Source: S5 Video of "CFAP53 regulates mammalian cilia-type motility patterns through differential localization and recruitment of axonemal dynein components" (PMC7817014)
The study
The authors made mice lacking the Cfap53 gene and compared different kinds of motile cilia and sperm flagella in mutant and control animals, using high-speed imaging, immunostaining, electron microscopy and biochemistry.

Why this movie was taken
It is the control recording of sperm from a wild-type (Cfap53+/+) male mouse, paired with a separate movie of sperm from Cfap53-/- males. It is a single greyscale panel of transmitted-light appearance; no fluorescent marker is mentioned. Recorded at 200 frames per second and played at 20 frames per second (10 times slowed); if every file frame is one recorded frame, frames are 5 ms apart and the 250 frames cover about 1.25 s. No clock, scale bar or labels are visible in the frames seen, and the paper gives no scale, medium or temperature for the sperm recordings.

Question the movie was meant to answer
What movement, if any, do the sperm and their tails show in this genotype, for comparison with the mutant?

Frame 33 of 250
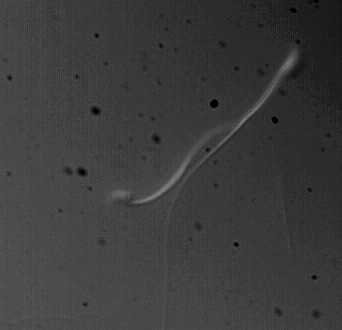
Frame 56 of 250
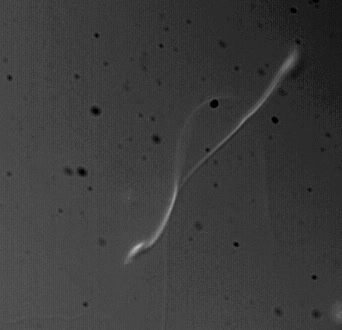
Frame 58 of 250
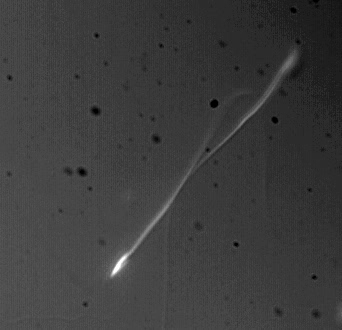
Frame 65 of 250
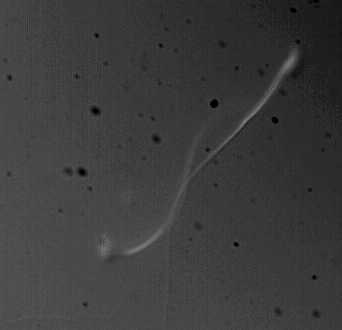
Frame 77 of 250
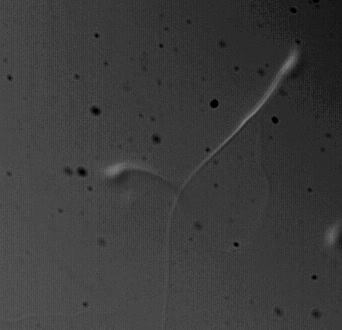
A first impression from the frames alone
Deep bend changes side, and the head's lateral offset mostly mirrors it, as a half-roll of a cell with one fixed bending bias would predict. Seen: in many deep strokes the head joins the midpiece with a sideways jog toward the outside of the bend. It lies on one hand of the forward-pointing axis in left-turning strokes (frames 29, 136, 242) and on the other in right-turning strokes (93, 185, 213, 225). The hook tip appears to face the inside of the bend. Established: the mouse sperm head is hooked and joined to the tail eccentrically, so it is a handed marker of roll. Inference: the same doublets may always make the deep stroke while the whole cell rolls over; a reversal of dynein bias alone would not mirror the head. Frames 65 and 150, just after a side change, are exceptions: the head seems to lie on the inner side. The roll may be unfinished when the new bend starts, or blur may mislead.

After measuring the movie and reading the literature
Sperm deep bends change side; roll unproven
One swimming mouse sperm changed the side of its deep bends five times, as rolling sperm are already known to do, but the sideways head offset offered as proof of rolling falls where the microscope's shading would put it and cannot decide.

A mouse sperm head is flat and hooked, so its side could show whether the cell has rolled. The reader saw deep bends change side, the head's jog mostly mirroring them, and inferred half-rolls of a cell with one fixed bend bias.

Two tests that this needs are missing or negative. Nothing here separates a true head flip from shading, and the flare test for rolling is not significant.

The bend change is seen. With duplicates removed, one cell makes 12 deep strokes in 1.0 s and changes side in 5 of 11 gaps, by eye.

The jog is seen too, but it is a poor marker. The bright head lobe is upper left of the dark one in 147 of 147 frames. Left-turning strokes are mostly made heading left or down, right-turning ones up or upper right. In 67 of 68 scored deep-stroke frames the bright lobe is outside the bend, and the shading axis predicts the same 67. The 16 discordant frames all follow shading, but 15 are reverse-bend frames that fit an unrolled head equally well. Frames 65 and 150, the reader's exceptions, could not be scored. The lobe measure follows shading almost by construction. Tracing the neck instead failed twice, and the second trace went against shading in 12 of 18 discordant frames. Contrast inversion was undecided. One clear hook, frames 42-50, points inside the bend, with no clear counterpart on the other side.

Rolling has separate but weak support. The head flares five- to six-fold over a straight midpiece at frames 60, 146, 206-210 and 233, while the static cell stays constant. Strong flares fall in 3 of 5 side-change gaps and 1 of 6 same-side gaps (P 0.16). Two side changes have no flare. That corrects my earlier count of weak flares there.

The pattern resembles Babcock and colleagues, 2014: cheek-to-cheek rolling sets the bend bias, with a bright head and linear waveform at the transition, and abortive rolls. Holography later showed alternating rolls with light peaks. My 65% for rolling rests largely on those papers.

S11 and S12 show no comparable flare, but each is one cell for 0.25 s; S12's hook seems to keep its side, by eye. S6 is immotile. In the text and figures opened, the source paper uses the movie only as a motile control.

Cause and doublet identity are untested. This is probably known sperm rolling in one cell, with an uninformative cue.

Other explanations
A. The offset is a true roll marker. Fits 67 of 68 scored deep-stroke frames, but shading predicts the same 67; the 15 reverse-bend discordances fit both. Frames 65 and 150 need an unfinished roll. About 30%.
B. Bend bias switches without rolling. Would fit the two side changes without a flare; would not by itself give the flares. About 20%.
C. Flares are focus or tilt, without a completed roll. One focal plane cannot exclude it; the flare at 206-210 shows that a flare need not mean a side change. About 35% for any one flare.
D. Duplicates, lamp flicker or tracking error as the source of flares: excluded (duplicates removed; static cell r = 0.01).

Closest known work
PMC4354980 (Babcock 2014, BMC Biol; opened) is nearest. Same: asymmetric beat with rolling between left and right cheek, orientation setting the bend bias, bright head and linear waveform at the transition, abortive rolls with flare but no change. Differs: cheek orientation scored in many cells; here one cell, orientation not readable.
PMC6023239 (2018, PLoS One; opened): light peaks mark rolls whose direction alternates, by 3D holography; a non-rolling sperm lacks the periodic flare. Roll direction cannot be read here.
PMC8387022 and PMC11809349: openings only.
Left as new: nothing established.

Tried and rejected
Straight midpiece extrapolation: curvature pushes the head to the inside; outside-of-bend 0.31, shading 0.64, 32 of 32 discordant to shading, all unusable for that reason. Minimal-path trace: jumped to the bright head; went against shading, 6 of 18 discordant. Contrast inversion: haloes, undecided. Script failure on S11/S12, rerun. My first draft credited weak flares to two side changes; the per-gap test shows those brightenings (frames 27, 108) fall inside strokes, so those gaps have none. It also gave one stroke as 155ff, now 150-157. Head positions in S11/S12 were set by hand.

